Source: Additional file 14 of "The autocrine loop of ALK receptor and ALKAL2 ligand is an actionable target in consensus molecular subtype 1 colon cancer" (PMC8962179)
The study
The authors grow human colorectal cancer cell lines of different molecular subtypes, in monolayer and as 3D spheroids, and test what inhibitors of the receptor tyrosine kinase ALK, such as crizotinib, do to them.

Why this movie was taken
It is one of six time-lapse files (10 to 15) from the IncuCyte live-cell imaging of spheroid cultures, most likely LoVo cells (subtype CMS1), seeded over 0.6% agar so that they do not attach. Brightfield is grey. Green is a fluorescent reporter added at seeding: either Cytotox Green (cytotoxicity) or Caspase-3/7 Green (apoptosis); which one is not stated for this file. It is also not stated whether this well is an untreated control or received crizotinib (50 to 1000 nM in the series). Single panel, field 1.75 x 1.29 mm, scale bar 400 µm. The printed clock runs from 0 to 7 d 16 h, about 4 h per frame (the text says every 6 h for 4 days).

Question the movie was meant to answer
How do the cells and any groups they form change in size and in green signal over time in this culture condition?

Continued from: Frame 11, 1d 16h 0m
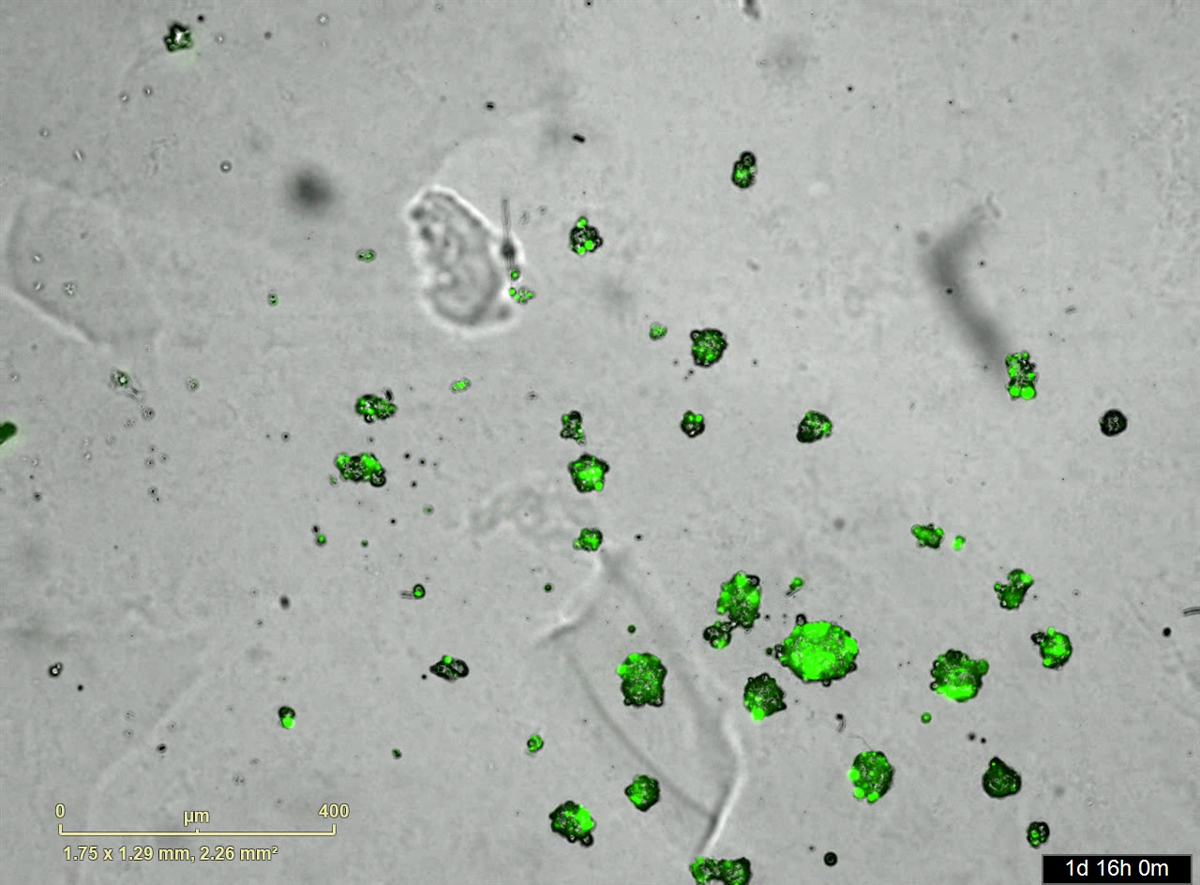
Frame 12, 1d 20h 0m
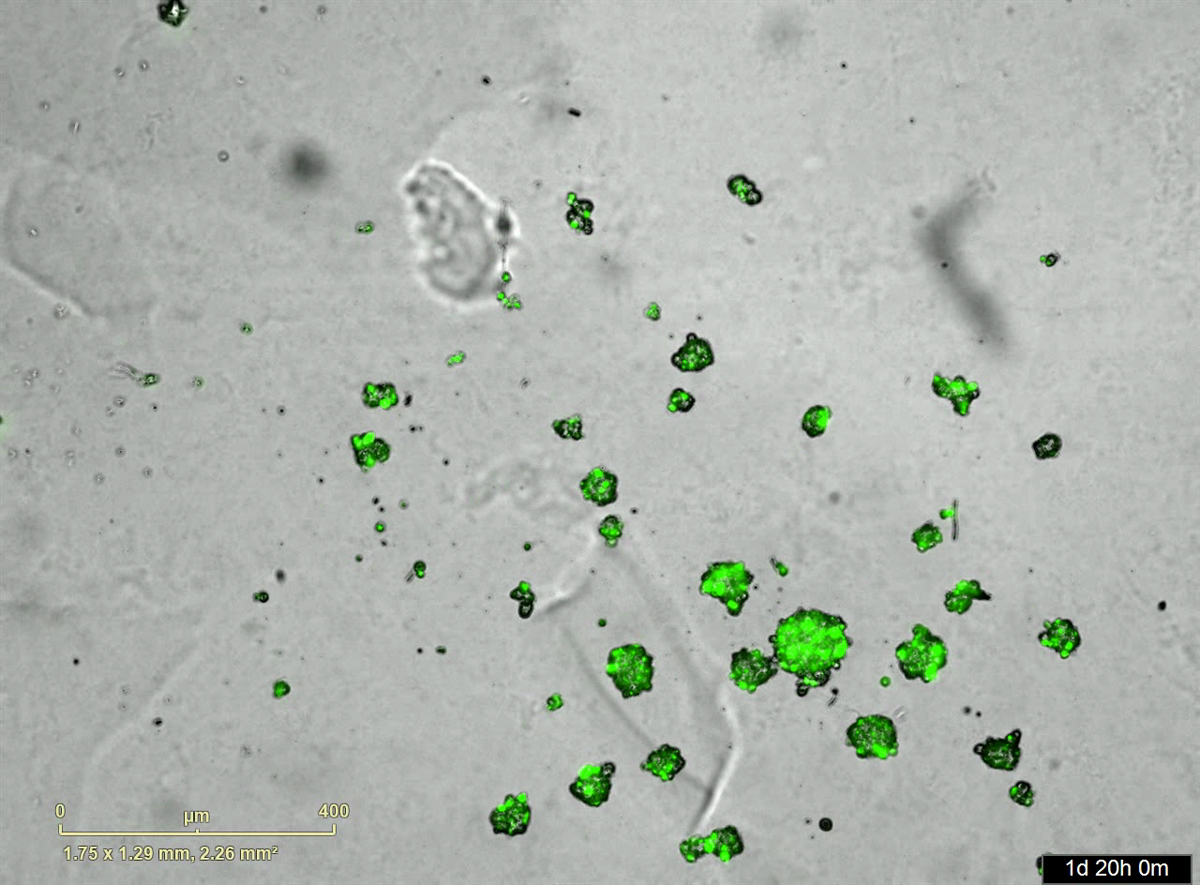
The carcinoma aggregates keep pulling in what touches them, while cell death appears to persist in the largest and may be spreading to others. The largest aggregate has rounded from an oval to about 112 by 106 µm, excluding a new, mostly reporter-negative lobe beneath it. Those cells may have been captured or turned into view from its dark edge clusters. Either way, labelled and still-unlabelled cells share one body. The neighbour to its lower left now appears to meet it through a few dark cells, so the next fusion may be starting. The small side group necked to the upper aggregate is gone, leaving only a short stub there, so it was probably drawn in.

The largest aggregate's signal stays extensive but is patchier, without a clear further rise. Label now covers more of the upper aggregate and the right-hand neighbour, which fits some new death, though both changed orientation. An aggregate further out remains mostly negative, so vulnerability is still uneven.

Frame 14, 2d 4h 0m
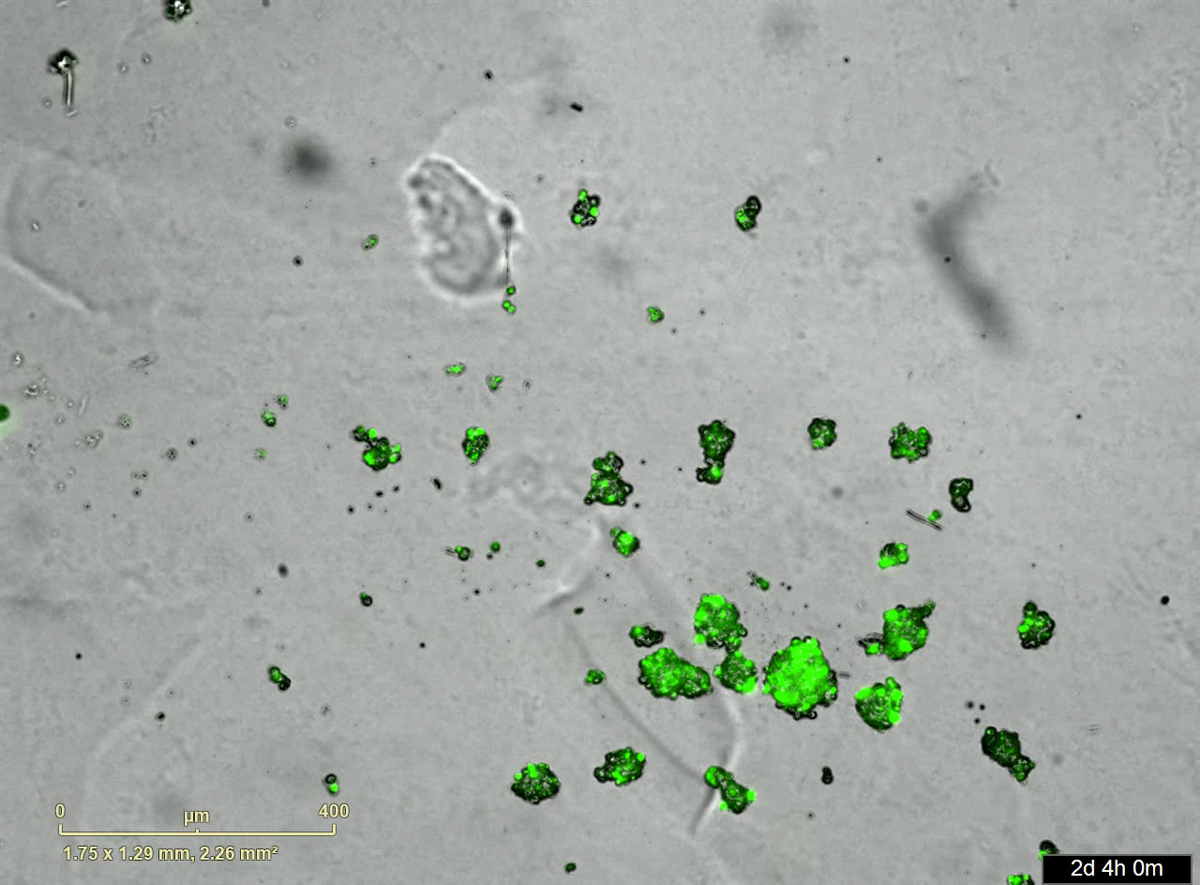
The carcinoma cells are still building larger bodies mainly by joining neighbours, as the largest aggregate has hardly changed size. The oval to its left and the group below that drew together over 8 h and are now one elongated body about 105 µm long, while the right-hand neighbour has joined the small stubbed group above it. Mostly reporter-negative pairs, one above and one at the lower right, have also joined but remain necked, so rounding lags behind adhesion. Contact does not guarantee fusion: the lower-left neighbour I thought was starting to fuse with the largest aggregate is separated by a gap, and the upper aggregate now touches it instead.

The largest aggregate no longer shows its dark lobe, which it drew in or turned out of view, and its signal is again more continuous with a weak rim. That fits continuing death, although rotation could contribute. Several dark aggregates show no similar rise, so death remains uneven.

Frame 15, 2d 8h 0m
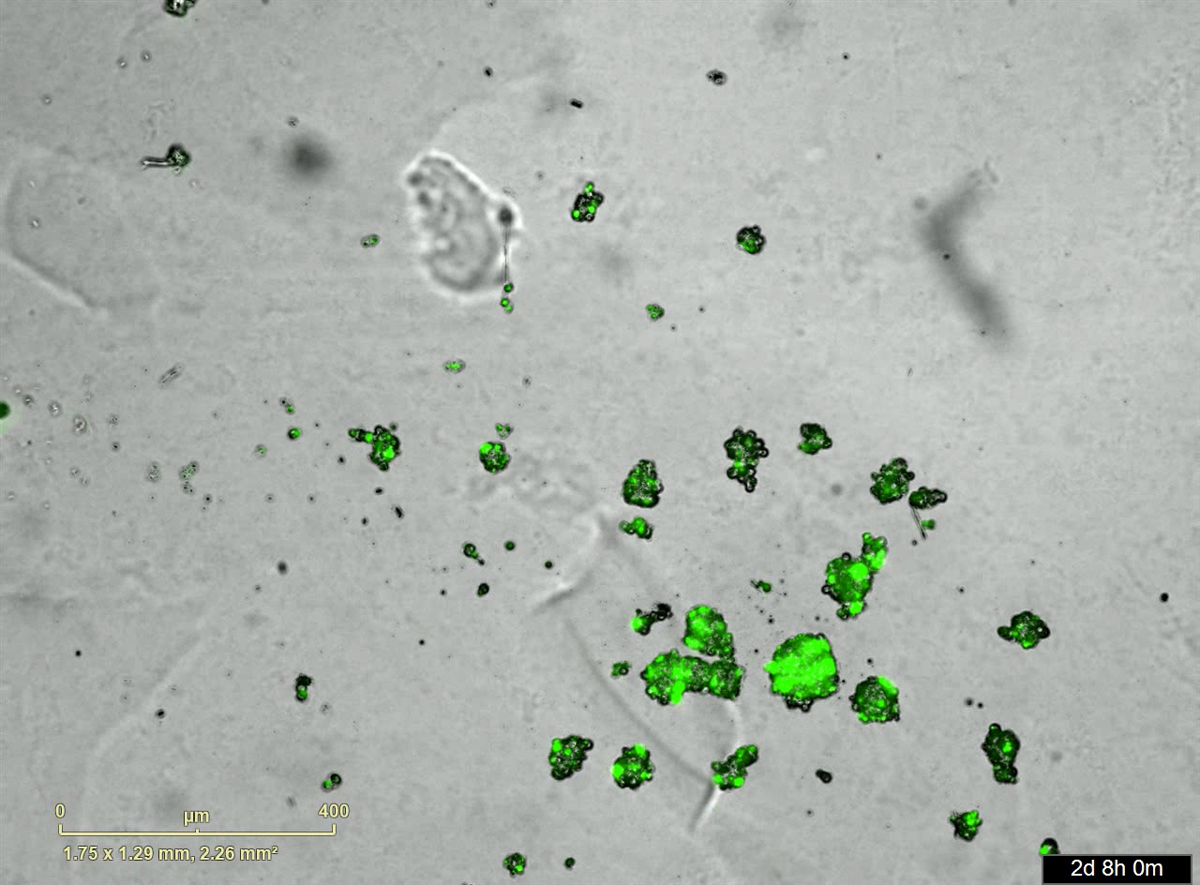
The carcinoma aggregates are still growing by joining, and this interval shows fusion and compaction at several stages. The elongated body left of the largest aggregate has met the smaller one that lay between them, making one knobbly mass about 145 µm long; the upper aggregate lies against it but is still partly separated by a cleft. The right-hand neighbour has shifted about 100 µm and now carries a reporter-rich lobe, most likely the small labelled group that was above it. The necked reporter-poor pair further up has rounded into one compact body, as expected if contacts widen after adhesion, while two other pairs stay necked.

The largest aggregate has hardly changed size, so any division there is too slow to show or is offset by death and packing. Strong signal fills most of it, leaving weakly labelled cells mainly along its lower edge. That fits advanced, persistent death, although rotation could redistribute the rim. The aggregate below the right-hand neighbour shows fewer bright edge cells, so labelling is not rising everywhere.

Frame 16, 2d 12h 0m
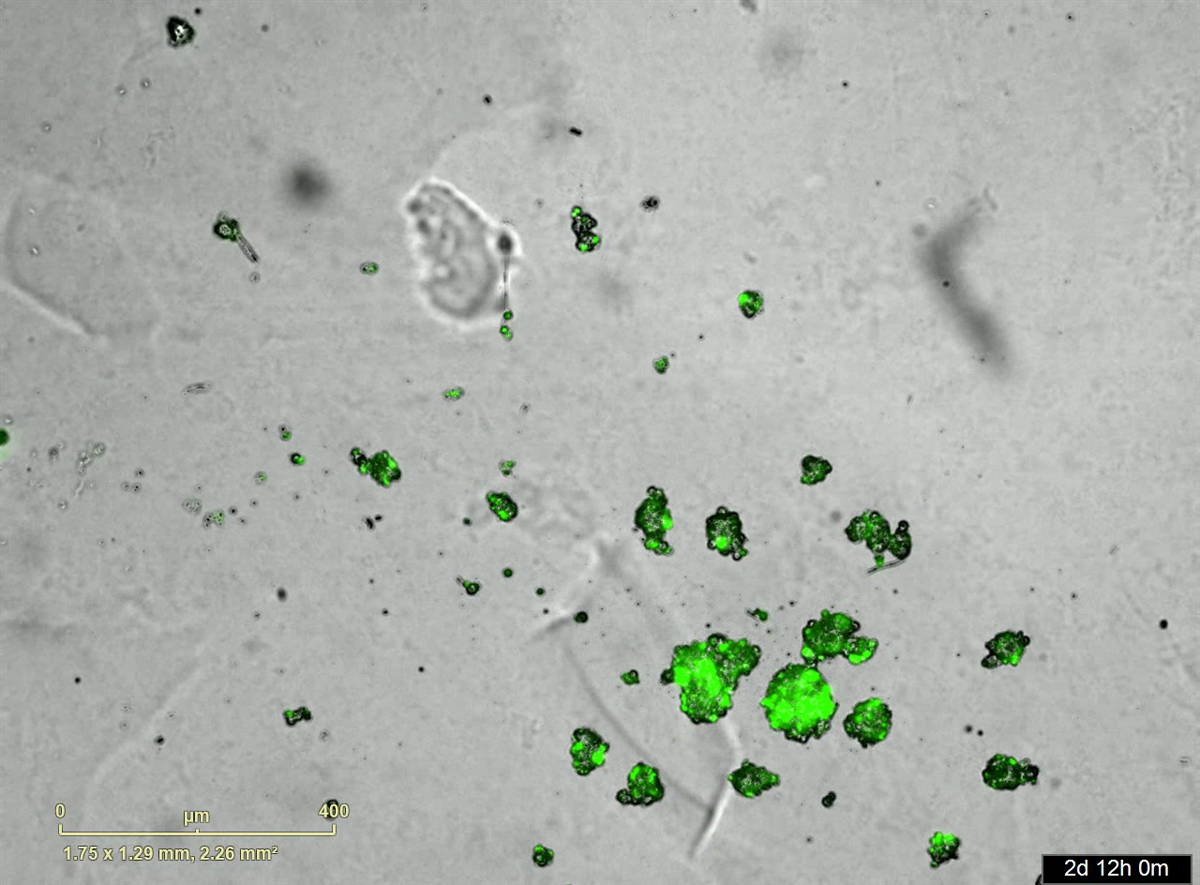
The carcinoma aggregates are going through another burst of joining, and the fused mass left of the original largest aggregate now rivals or exceeds it in area. The upper aggregate has closed the cleft and merged with the knobbly mass. Their product is a broad, lobed body about 130 µm across, shorter than the earlier chain, so cell contacts are widening as well as forming. The small half-labelled group beside it is gone, probably captured. The right-hand neighbour has moved about 80 µm and now touches the largest aggregate, though not yet fused. Further up, two more pairs have joined, and one necked pair has rounded up.

Reporter signal is strong through the new mass's centre, where overlap of already labelled cells could explain it without new death. The largest aggregate keeps its size, but its signal is patchier, with more weakly labelled cells along its lower rim. This suggests surviving cells at its surface and argues against uniform death. The right-hand neighbour has lost its bright central patch, probably by rotation.

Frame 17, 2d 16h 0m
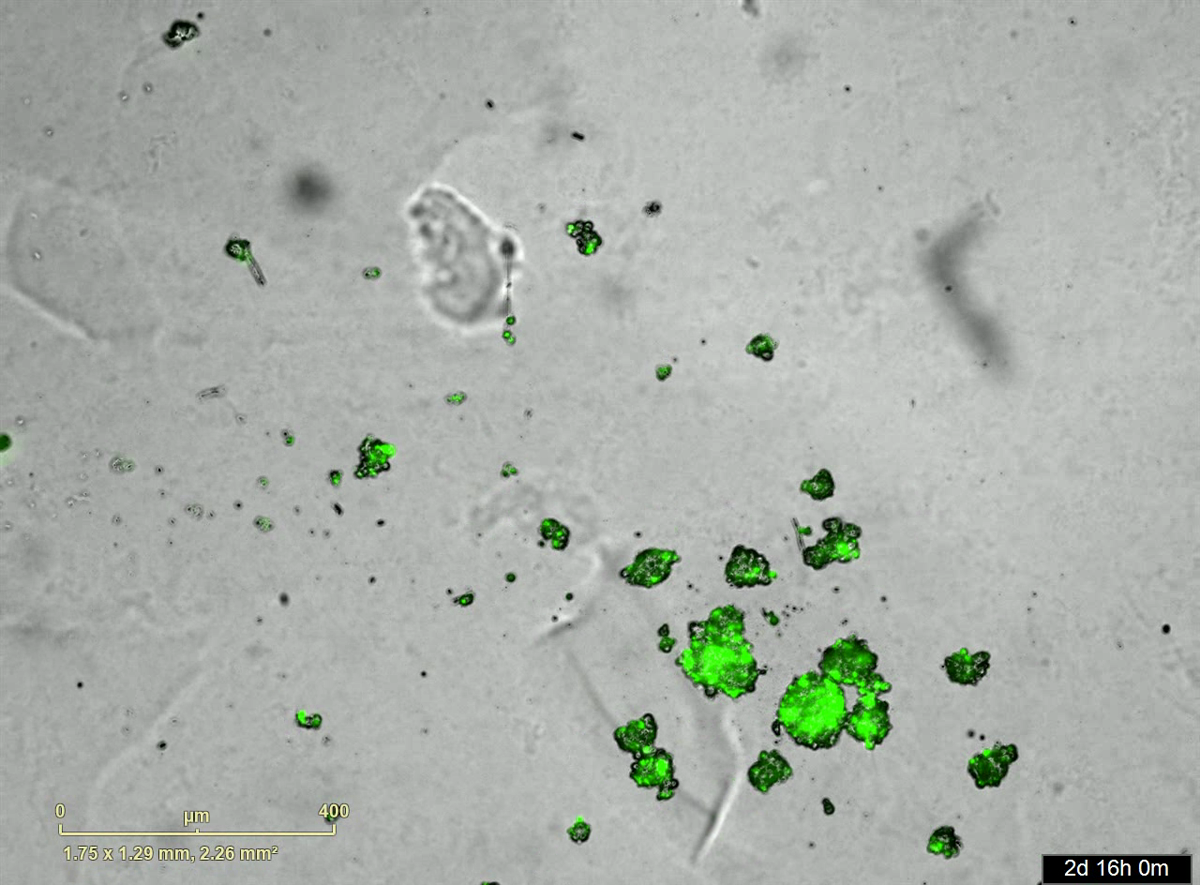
The carcinoma aggregates are starting another round of joining, this time between bodies that are already compact. The right-hand neighbour still touches the largest aggregate, and its reporter-rich side lobe now reaches the aggregate below, which also meets or nearly meets the largest. The three enclose a small gap, so contacts have formed at points but have not yet widened. Much of the bridge is labelled cells. Dying cells often lose cadherin adhesion, so this link may prove weak. At the lower left, two aggregates that lay apart have drawn into a necked pair.

The fused mass to the left has turned and still carries a distinct lobe, so its rounding lags. The largest aggregate is slightly narrower, about 97 by 110 µm, with strong signal and a thin weak rim, giving no sign of net growth. The lowest of the trio shows more signal, perhaps new death, while the right-hand neighbour's main body stays mostly weak.

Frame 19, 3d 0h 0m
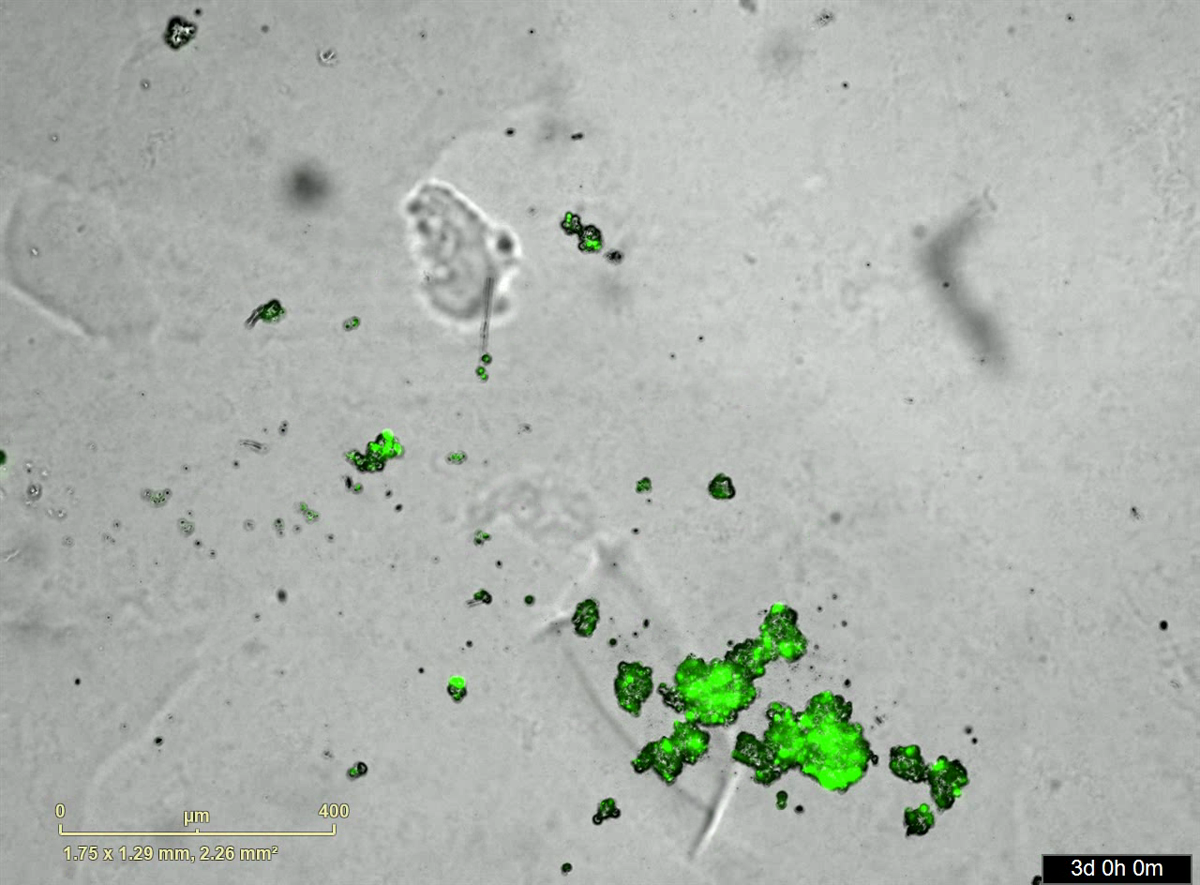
The carcinoma aggregates have gone through the strongest fusion burst so far. The trio closed its gap by 68 h and became one three-lobed body by 72 h, about 145 µm across. I suggested the bridge of labelled cells might prove weak, but it held, so enough adhesive cells must have linked the members. The mostly reporter-negative aggregate to its lower left has since met it. The left mass drew in its upper lobe and now ends a chain of two groups that came down from above.

Aggregates have converged from above and from the right, some by over 100 µm. A shallow dip in the agar that collects them passively would explain this better than one-way flow; directed migration seems unlikely with so little grip.

Size is therefore rising through fusion, with no clear sign of division. Strong signal persists in the former largest aggregate's part of the new body, while newly attached members remain weaker, so fusion is mixing death-rich and apparently living regions rather than revealing a general death wave.

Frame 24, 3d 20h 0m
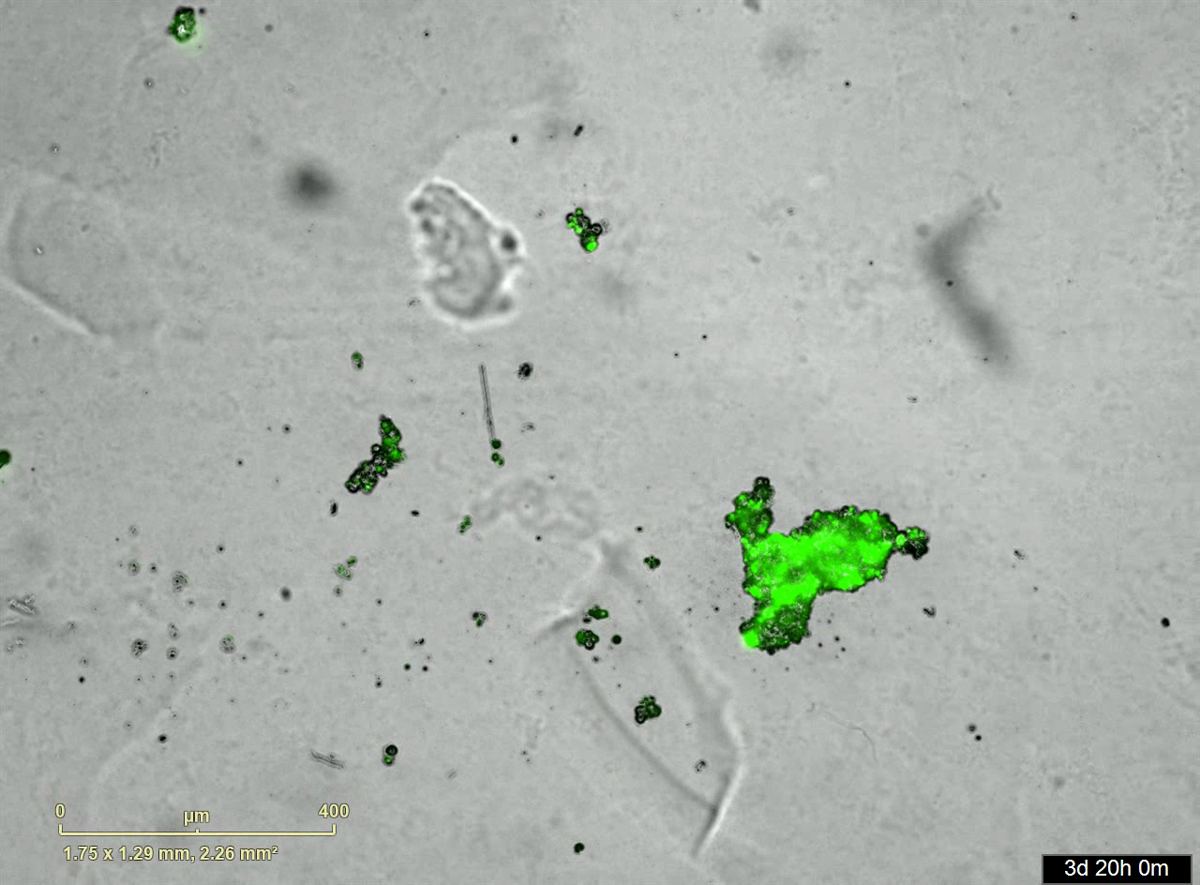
The carcinoma aggregates have fused almost completely: nearly every large group near the cluster now belongs to one body. The right-hand groups linked by 76 h, and by 80 h they and the two big masses formed a straggling assembly over 450 µm long. It had turned and folded into a Y by 84 h, and its arms then shortened, so it spans about 300 µm at 92 h. That is adhesion followed by compaction, probably cortical tension widening contacts; growth by division is not evident. The body also travelled over 200 µm from its starting place and apparently captured a small group on its upper arm. This weakens my fixed agar-dip explanation; moving medium may contribute more.

Strong reporter signal fills the two former cores and the junction between them, and has spread into the right arm and part of the lower one, while arm tips stay weaker. New death is plausible, but folding and thickening overlap labelled cells. Away from it, two groups joined into a rod-like, mostly weakly labelled aggregate.

